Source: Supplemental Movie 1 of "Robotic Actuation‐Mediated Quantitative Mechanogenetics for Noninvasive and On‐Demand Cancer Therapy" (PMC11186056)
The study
The authors put a mutant bacterial mechanosensitive channel (MscL-I92L, "mMscL") into mammalian cells and test whether pressing on the cells can be used to control calcium signalling and engineered genes.

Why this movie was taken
To compare loads on cultured cells (293T according to the text; the frames do not name the line). Cells in 3D gel lie under a glass coverslip on which a weight is set down and lifted (drawing, top right). Top row: control cells expressing free GFP, 2 N; left, 488 nm plus bright field; right, 561 nm. Bottom row: mMscL-GFP cells, 561 nm, at 0.5, 2 and 5 N. Green marks GFP or mMscL-GFP. The 561 nm channel is the calcium indicator X-rhod-1, shown in false colour (blue low, red high, scale 0-100); small insets show green/red overlays. The text gives one image per second, weight down at 7.5 s, then lifted or set down every 15 s, with loading repeated twice. Playback is labelled 12×; no clock is printed. Scale bars 100 µm.

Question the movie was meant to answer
Does the calcium signal change when weights are applied, and does this differ with load or with the expressed protein?

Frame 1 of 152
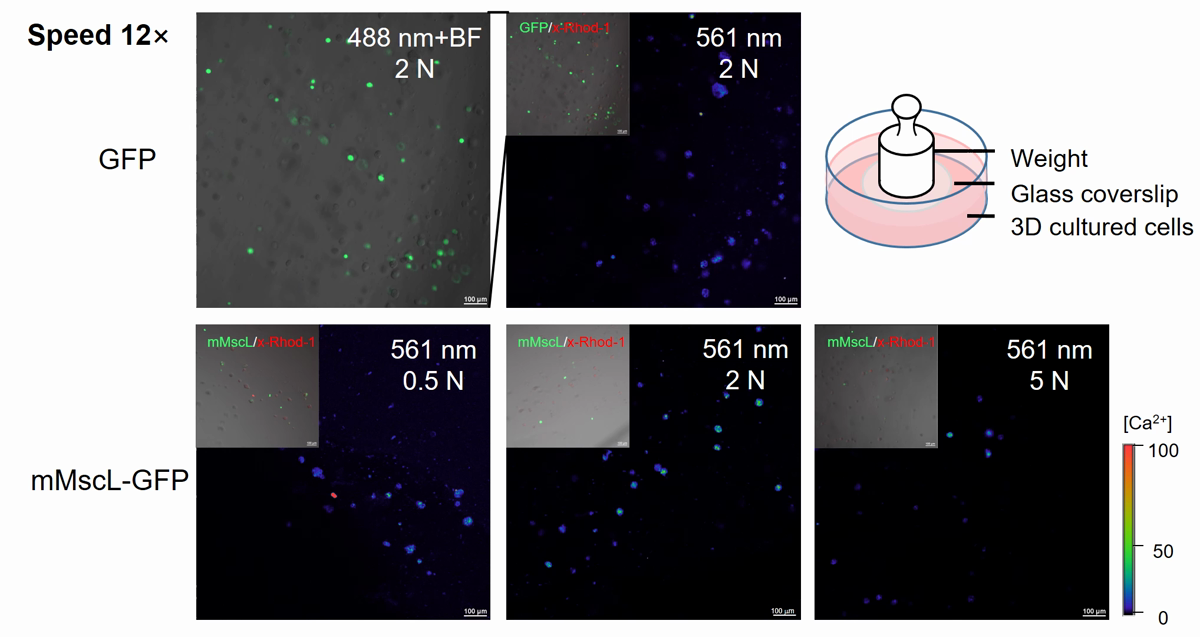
Rounded, mostly separate cells sit in a soft gel, so a weight on the coverslip should compress the gel and deform the cells, probably raising tension in their membranes. Resting mammalian cells hold cytosolic Ca2+ near 100 nM against millimolar levels outside, using pumps and exchangers, so even a brief opening of a permeable channel can raise it. In bacteria, MscL is an emergency valve that membrane tension pulls open into a poorly selective pore, estimated at more than 30 Å [PMC3652633]; the I92L mutant has already been used to make neurons respond to surface acoustic waves [cited in PMC10835878]. The experiment asks whether pressing lets Ca2+ in through mMscL, and how much force that takes. The free-GFP cells, tested at 2 N, control for native routes such as Piezo1 or membrane damage.

By the text's timing the cells are still unloaded, and most have X-rhod-1 low on the scale. Expression is sparse: in the overlays only a few cells per mMscL dish show clear mMscL-GFP, and most dye-bright cells do not, including several near mid-scale at 2 N and one at the top of the scale at 0.5 N. Uneven dye loading or stress therefore explains their brightness better than a leaky channel, although weak expression could be hidden. A cell without mMscL cannot test it, so responses may be confined to a minority.

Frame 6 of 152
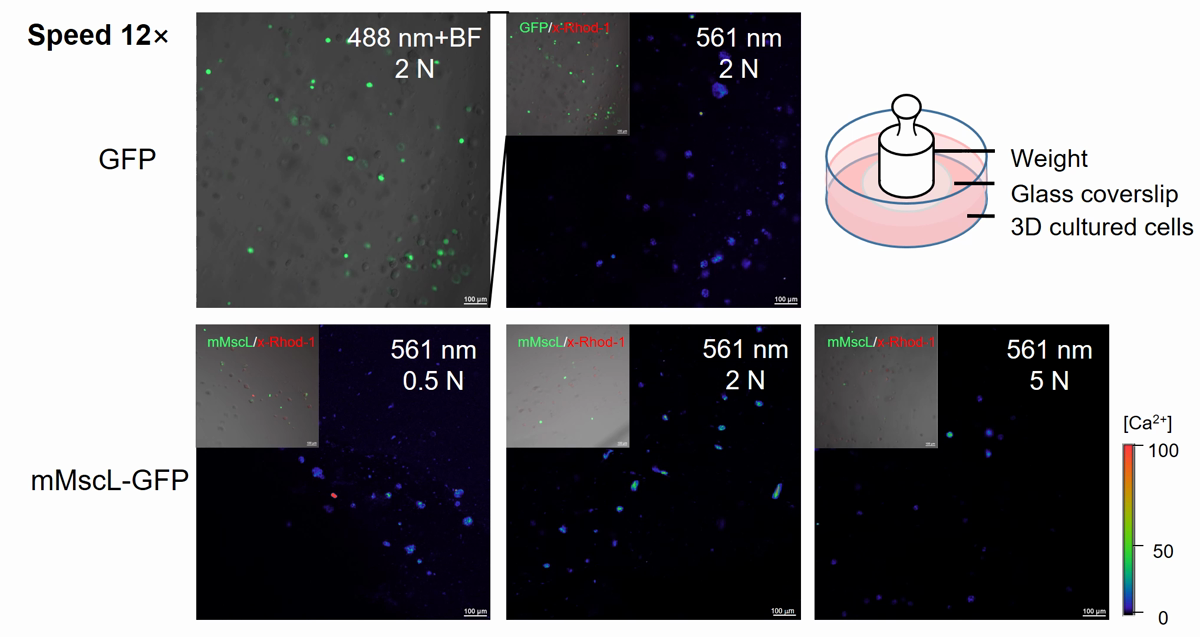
The gel in the 2 N mMscL dish has just been mechanically disturbed, most likely by the weight being set down, slightly before its nominal time. Its cells held their shape and X-rhod-1 level until the last image. Then several in the upper and middle field appear abruptly stretched or flattened, while those lower down stay rounded near their old positions. If the image is scanned line by line, gel moving mid-scan would distort cells this way, so these outlines are not a measure of cell strain.

X-rhod-1 does not rise across the dish: one elongated cell climbs from about 23 to 41 on the scale, but a flattened neighbour falls from about 46 to 24 and the typical cell dims by roughly a fifth. Smearing and refocusing would do both, and a Ca2+ response should outlast the movement.

The 5 N gel shifts in the same image. Its brightest cell rises to about 41, two neighbours fall by about a third or more, and faint cells come into view, a mixed change that fits refocusing better than Ca2+ entry. The free-GFP and 0.5 N cells stay at their earlier levels.

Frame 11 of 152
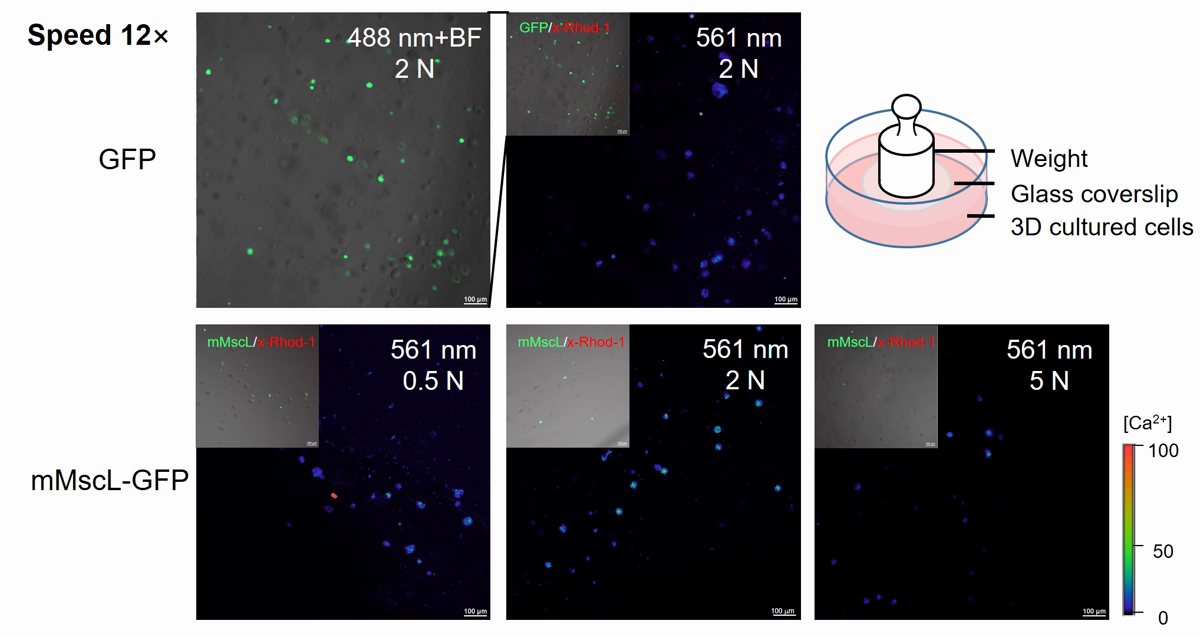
The cells in the 2 N mMscL dish have settled back to rounded profiles, nearly where they began. The stretched outlines vanished within an image or two, which supports the scan-distortion reading over lasting deformation. The typical cell's X-rhod-1 is within about a tenth of its level before the jolt, so no widespread rise has followed it.

The 5 N gel moves again: the faint cells seen during its shift have gone, the brightest cell drops to about half its starting level and a dim cell lower in the field becomes clearer. Opposite changes point to refocusing more than Ca2+ clearance.

MscL gates within milliseconds in patch-clamp studies, so strong opening should raise Ca2+ within seconds. In neurons carrying engineered MscL, the cytoskeleton appears to resist membrane stretch and hinder full opening [PMC5897719], and membrane folds could likewise buffer these cells. Equally, most cells bright enough to follow show no clear mMscL-GFP, so they may have no channel to open. The 0.5 N cells are unchanged, and so are the free-GFP cells apart from one briefly smeared at the field's edge.

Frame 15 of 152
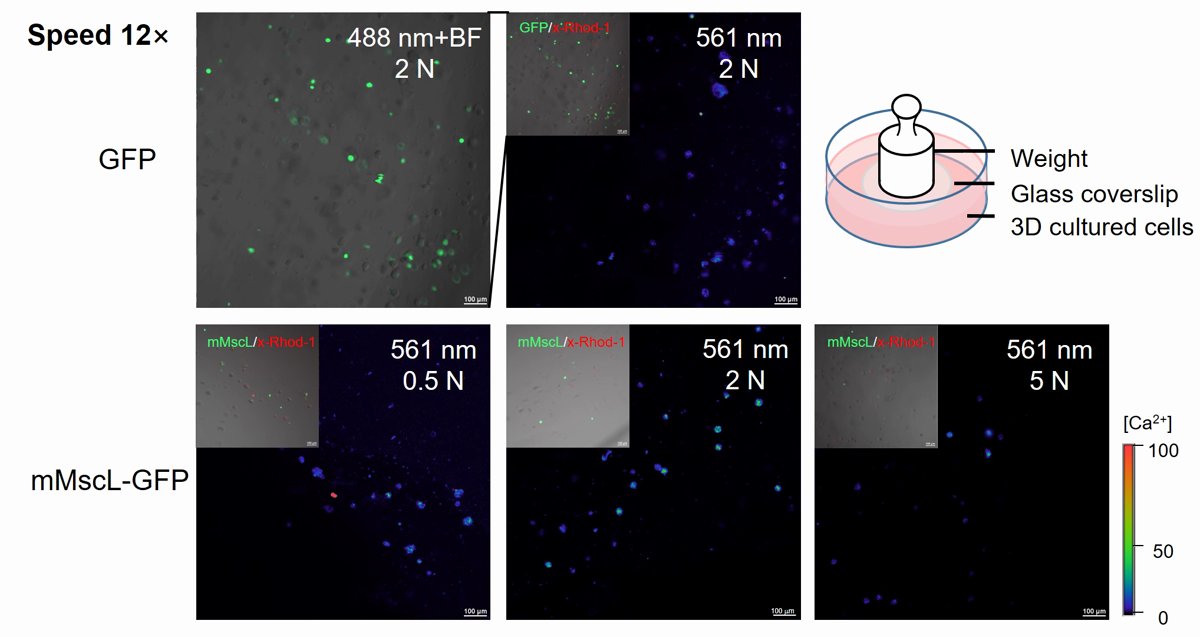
The free-GFP control gel has just been jolted, probably by its 2 N weight being moved. The control cells kept their shape until the latest image. Now one bright GFP cell near mid-field looks sheared and a few X-rhod-1-loaded cells below it are broken up or displaced, while cells higher up are unchanged. That pattern fits gel moving partway through a scan better than cells being torn. The dishes evidently do not move together, so each needs its own time zero.

X-rhod-1 stays low in nearly all control cells, with no sign yet of Piezo1-type entry or membrane damage, though this first image is too early to exclude a slower rise.

The 5 N mMscL dish is moving too. Its brightest cell sinks to about 6 on the scale and then rebounds to 18, while a dim cell lower in the field strengthens and then weakens. The opposite directions within a few images favour gel shifting through focus over Ca2+ entry in the rebounding cell. The mMscL cells at 0.5 and 2 N keep their levels, so they show no delayed response so far.

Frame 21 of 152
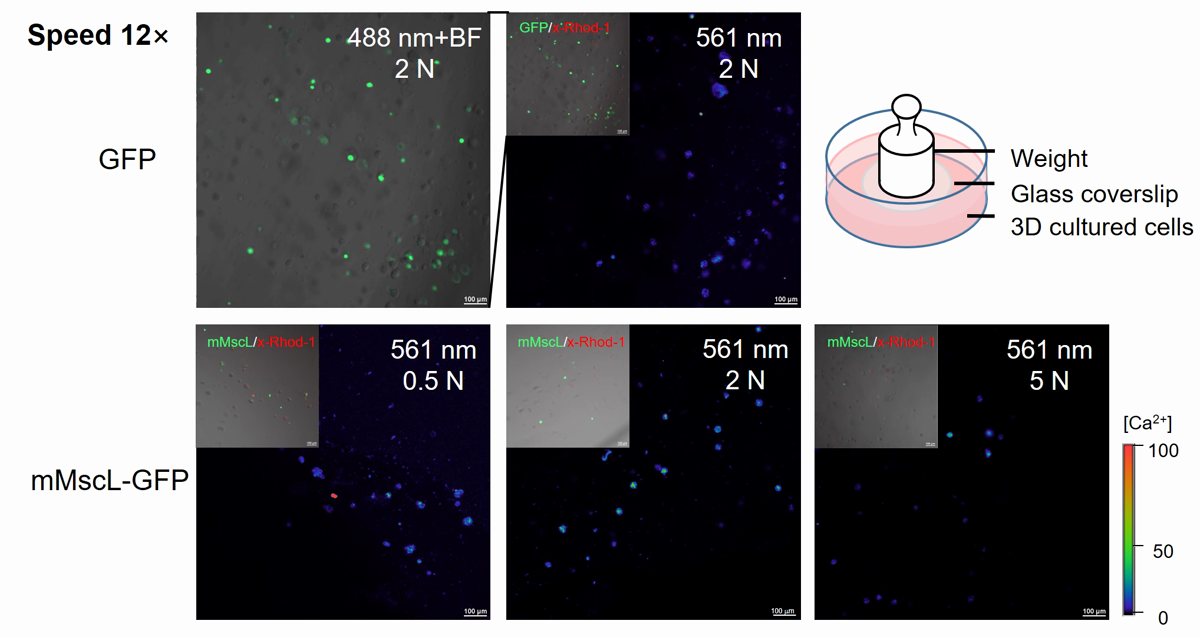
The free-GFP cells have recovered from the jolt with no sign of injury: the sheared-looking cell is compact and round again and X-rhod-1 stays low. Neither native channels such as Piezo1 nor membrane tearing has produced a visible Ca2+ rise there.

In the 5 N dish, the three brightest mMscL-dish cells fade together, the clearest from 33 to about 2 on the scale, while several dim cells brighten. Their abrupt return in the latest image is not Ca2+ entry: the dish again shows its opening image, and the control panel restarts with it, so the display is replaying a short recording. Recovery from the fade was therefore never recorded. Bleaching or dye escaping through open mMscL could dim cells, but would not brighten their neighbours, so gel moving out of focus remains the better explanation.

At 2 N, some cells have more than doubled from their starting level while others, including the lowest, have fallen to about a third. Those opposite shifts suggest a tilting or refocusing gel, although sparse mMscL expression could also make responses patchy. The 0.5 N cells hold their levels. No load has given a convincing population response.

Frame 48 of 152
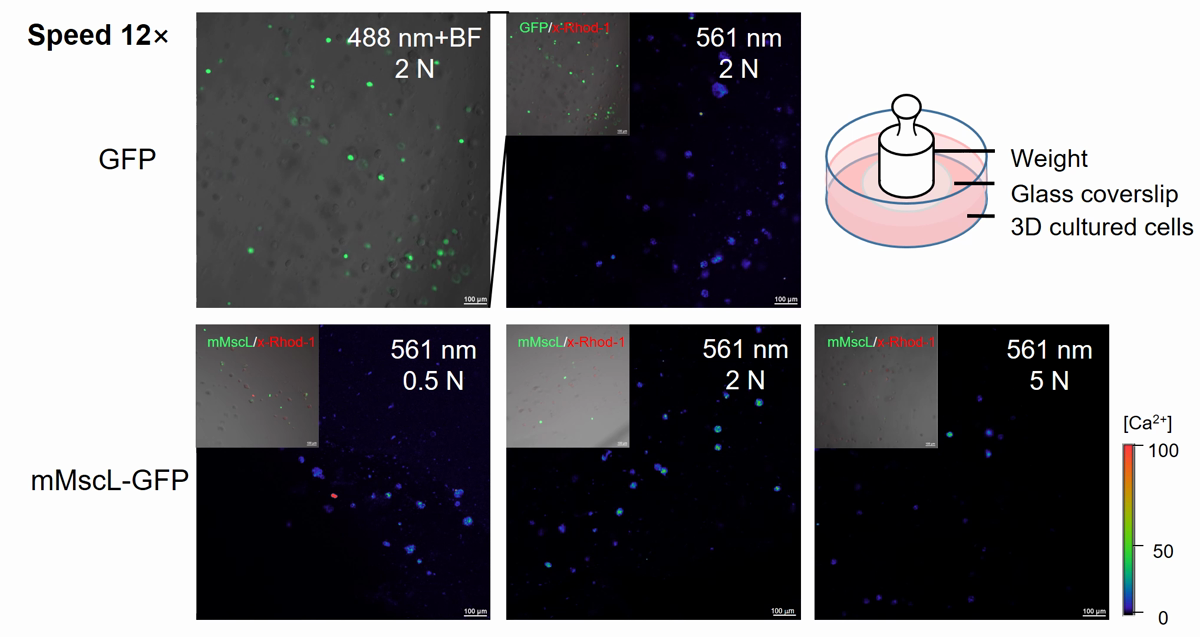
The 2 N mMscL dish swings between opposite patterns rather than building a Ca2+ response. At frame 24 an upper cell leaps from 14 to 62 on the scale and the lowest from 11 to 46, while two cells between them fall from 49 to 7 and 30 to 2. Most return by frame 26, and the pattern comes back around frames 30-32. Ca2+ entry could raise some cells, but not empty others in the same image, so the gel is probably tilting or changing depth. Jolts around frames 31 and 38 briefly stretch upper cells, which then round up; by frame 48 most of the brighter cells are close to their frame 1 levels. The cells and gel thus recover almost elastically, and no Ca2+ gain is carried over. The few cells with clear mMscL-GFP show no lasting rise either, although at 2 N they are dim and hard to follow.

The 5 N and free-GFP panels replay their short recordings, so their new fades and jolts are not further loadings. The 0.5 N cells barely change, and their panel probably also restarts near frame 33. Membrane tension may remain too low for detectable entry, or Ca2+ pumps and buffers may absorb a small influx.

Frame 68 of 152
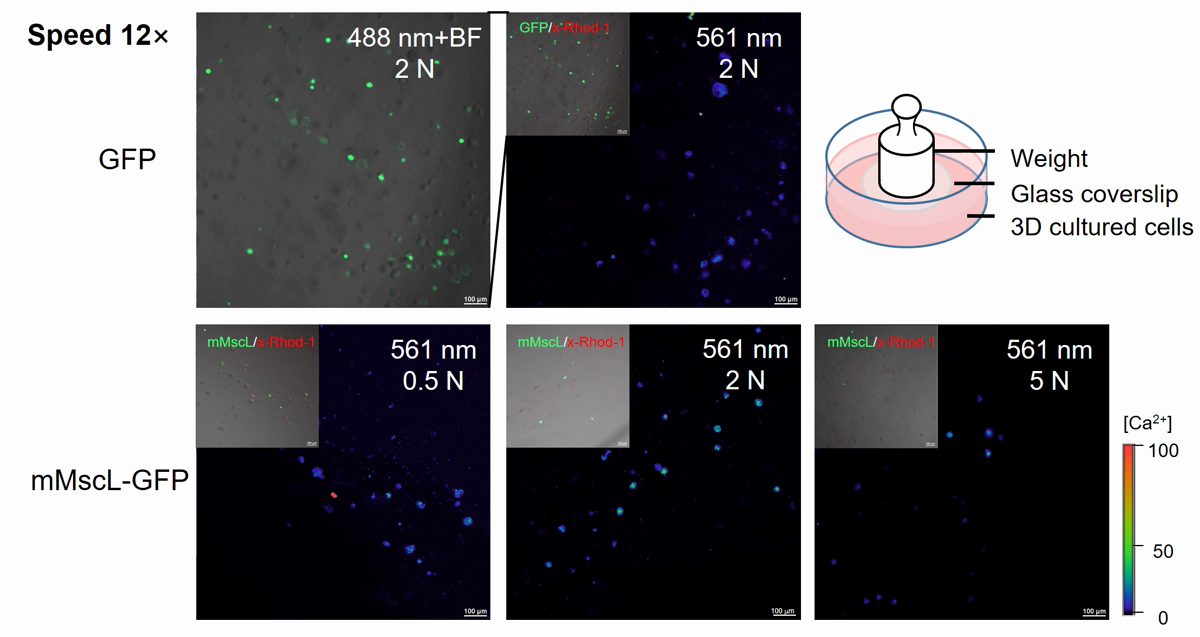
The 2 N mMscL dish supplies the only clearly new images here, and its cells still show no shared Ca2+ rise. The lowest cell is briefly stretched at frame 50, and a vertical pair of upper cells is distorted around frames 61-62; both regain rounded profiles. Brightness again moves in opposite directions: as the upper pair and the lowest cell dim around frame 61, cells between them brighten. By frame 68 the brighter of the central touching pair stands a little above its starting level, while one upper cell and the lowest stay below theirs. A gel that has settled slightly out of its first plane explains both, although a small Ca2+ response could be hidden beneath.

The 5 N and free-GFP panels replay; both show their opening image again at frame 61. The 0.5 N cell at the top of the scale stays there, so it could not display a rise even if Ca2+ increased.

Fully open MscL passes large molecules, even small proteins [PMC3652633]. Dye retention would argue against prolonged wide opening, but only in cells that carry the channel. X-rhod-1 can also report mitochondrial Ca2+ [PMC3473031], and dye trapped there would escape this test.

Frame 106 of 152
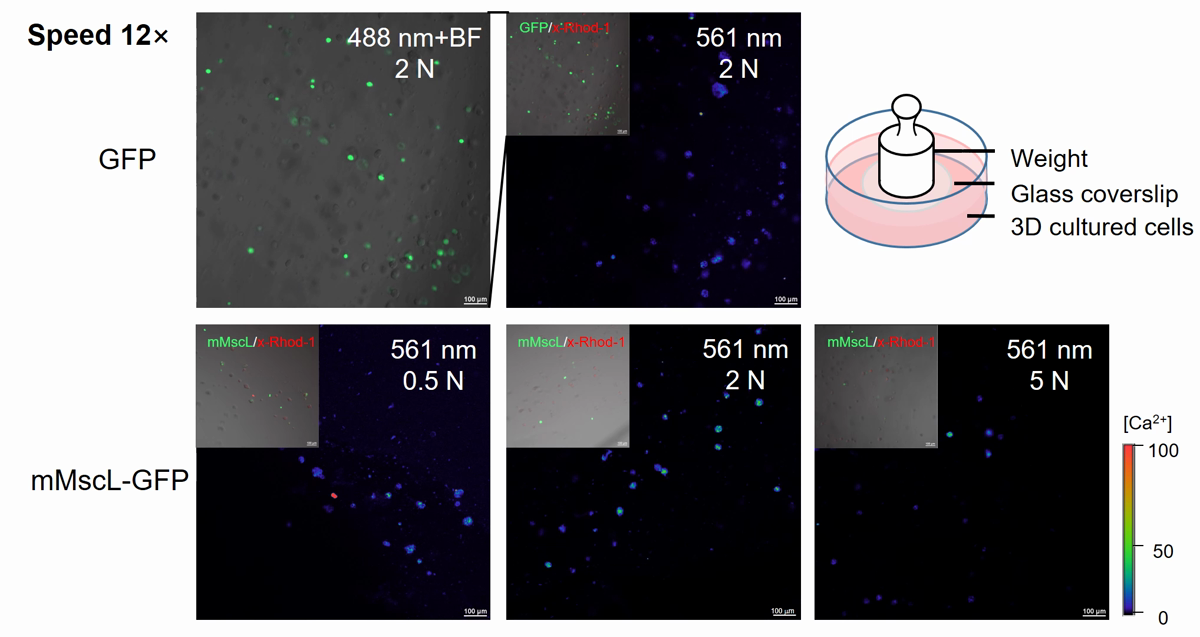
The 2 N mMscL cells finish their recorded sequence without a Ca2+ build-up. Up to about frame 78 they are round and steady; one upper cell and the lowest are dimmer than at the start, while the central touching pair and a few lower cells are slightly brighter, so there is no common step-up. The panel then returns to its first image, and the jolt of frame 6 reappears at frame 83, as do the opposite swings of frames 21-24. The later dimming and recovery are therefore the same event shown twice, not a response to another loading. One pass holds about 50 distinct images. At the text's one image per second that would cover about three weight changes, yet the cells keep no gain from any of them.

The 5 N panel continues its short replay of about 13 images, too few at that rate for a full cycle of loading and unloading. Within each pass the brightest cells fade in steps with a partial rebound, rather than switching between two levels, while other cells gain. That still favours movement through focus over Ca2+ held up by open channels.

Free-GFP and 0.5 N cells show no change beyond their repeats.

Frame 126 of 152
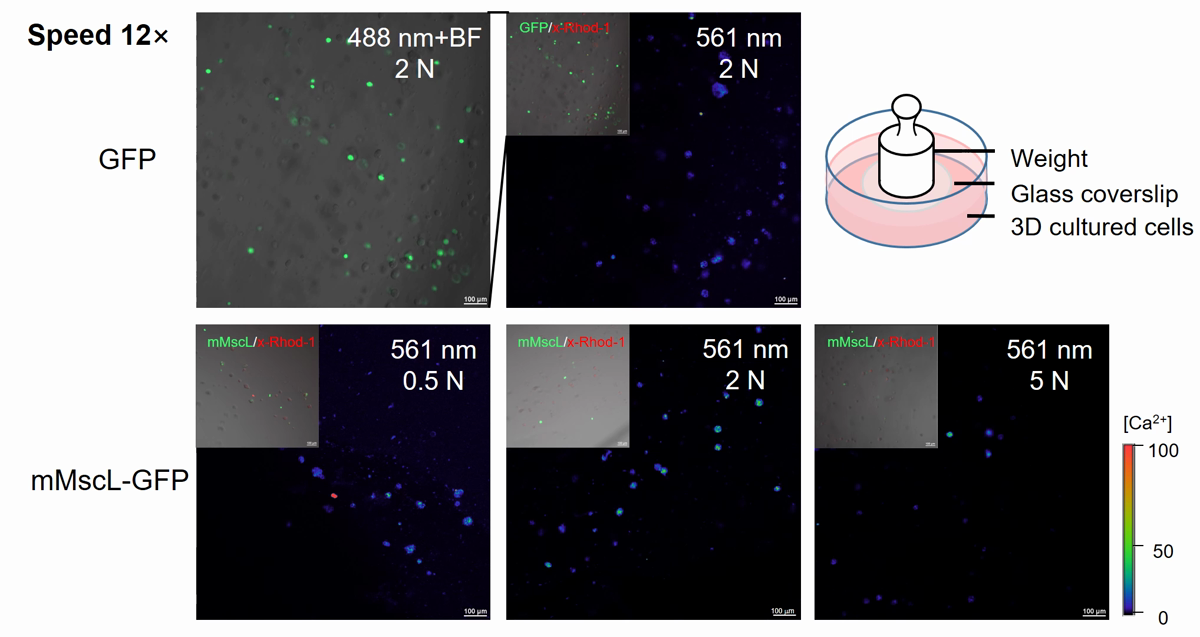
The system gives no new information here, because all four panels appear to be repeating earlier images. At 2 N the upper cells are smeared at frames 108 and 115 and round up again, but these are the jolts already seen at frames 31 and 38; the cells end in the same image as at frame 48. Their identical recovery cannot show that the cells resist repeated loading.

In the 5 N dish, the brightest cell fades and returns to about 41 on the scale because the recording restarts near frame 120, not because Ca2+ has been cleared and has entered again. The free-GFP panel restarts with it, and the 0.5 N cells stay level.

The membranes showed no gross Ca2+ overload during the single passes, but the short passes cannot exclude damage that builds up over many loadings.

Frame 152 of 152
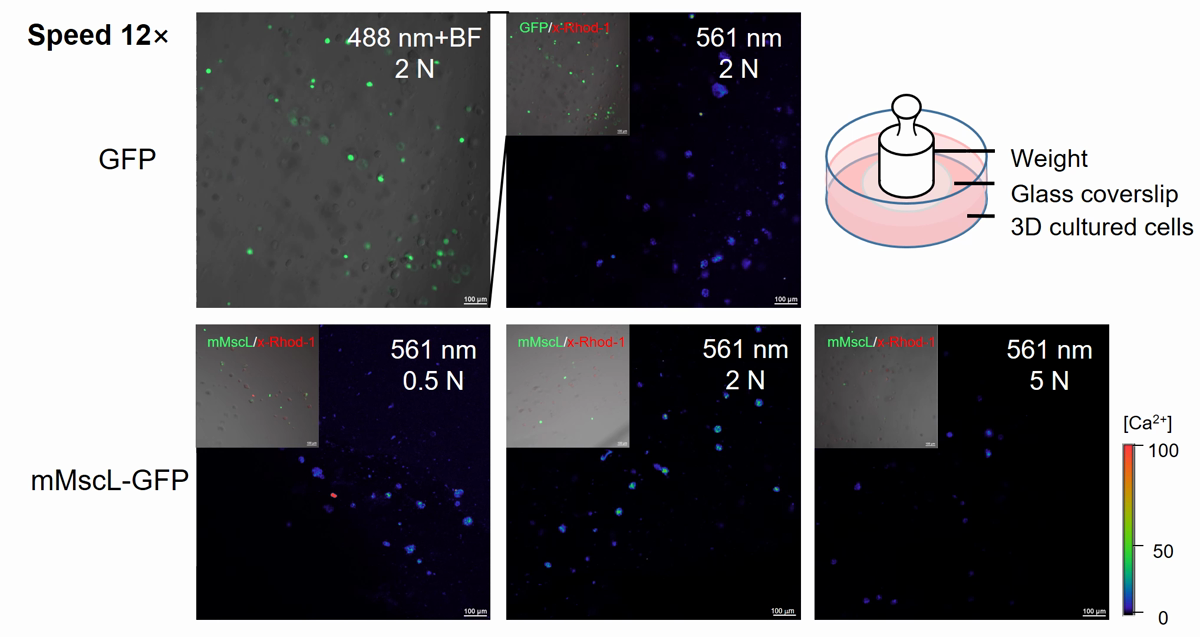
The mMscL cells finish without a sustained, shared Ca2+ rise at any load, but these last images again repeat earlier ones. At 2 N the stretched lowest cell (frame 127) and distorted upper cells (frames 138-139) are those of frames 50 and 61-62. The closing image, with the central pair slightly brighter and the lowest cell dimmer than at the start, matches the end of the first pass. In the 5 N dish the brightest cells end partway through their recorded fade. The 0.5 N and free-GFP cells hold their levels.

Compression spread through soft gel may raise membrane tension too little to open enough mMscL. Sparse expression is at least as serious: most cells bright enough to follow show no clear mMscL-GFP, so their steadiness says little about the channel. Without an ionophore response, a focus-independent reference and traces from confirmed expressers, the movie cannot separate closed channels from absent channels or from a small influx cleared by pumps, or establish a load threshold.

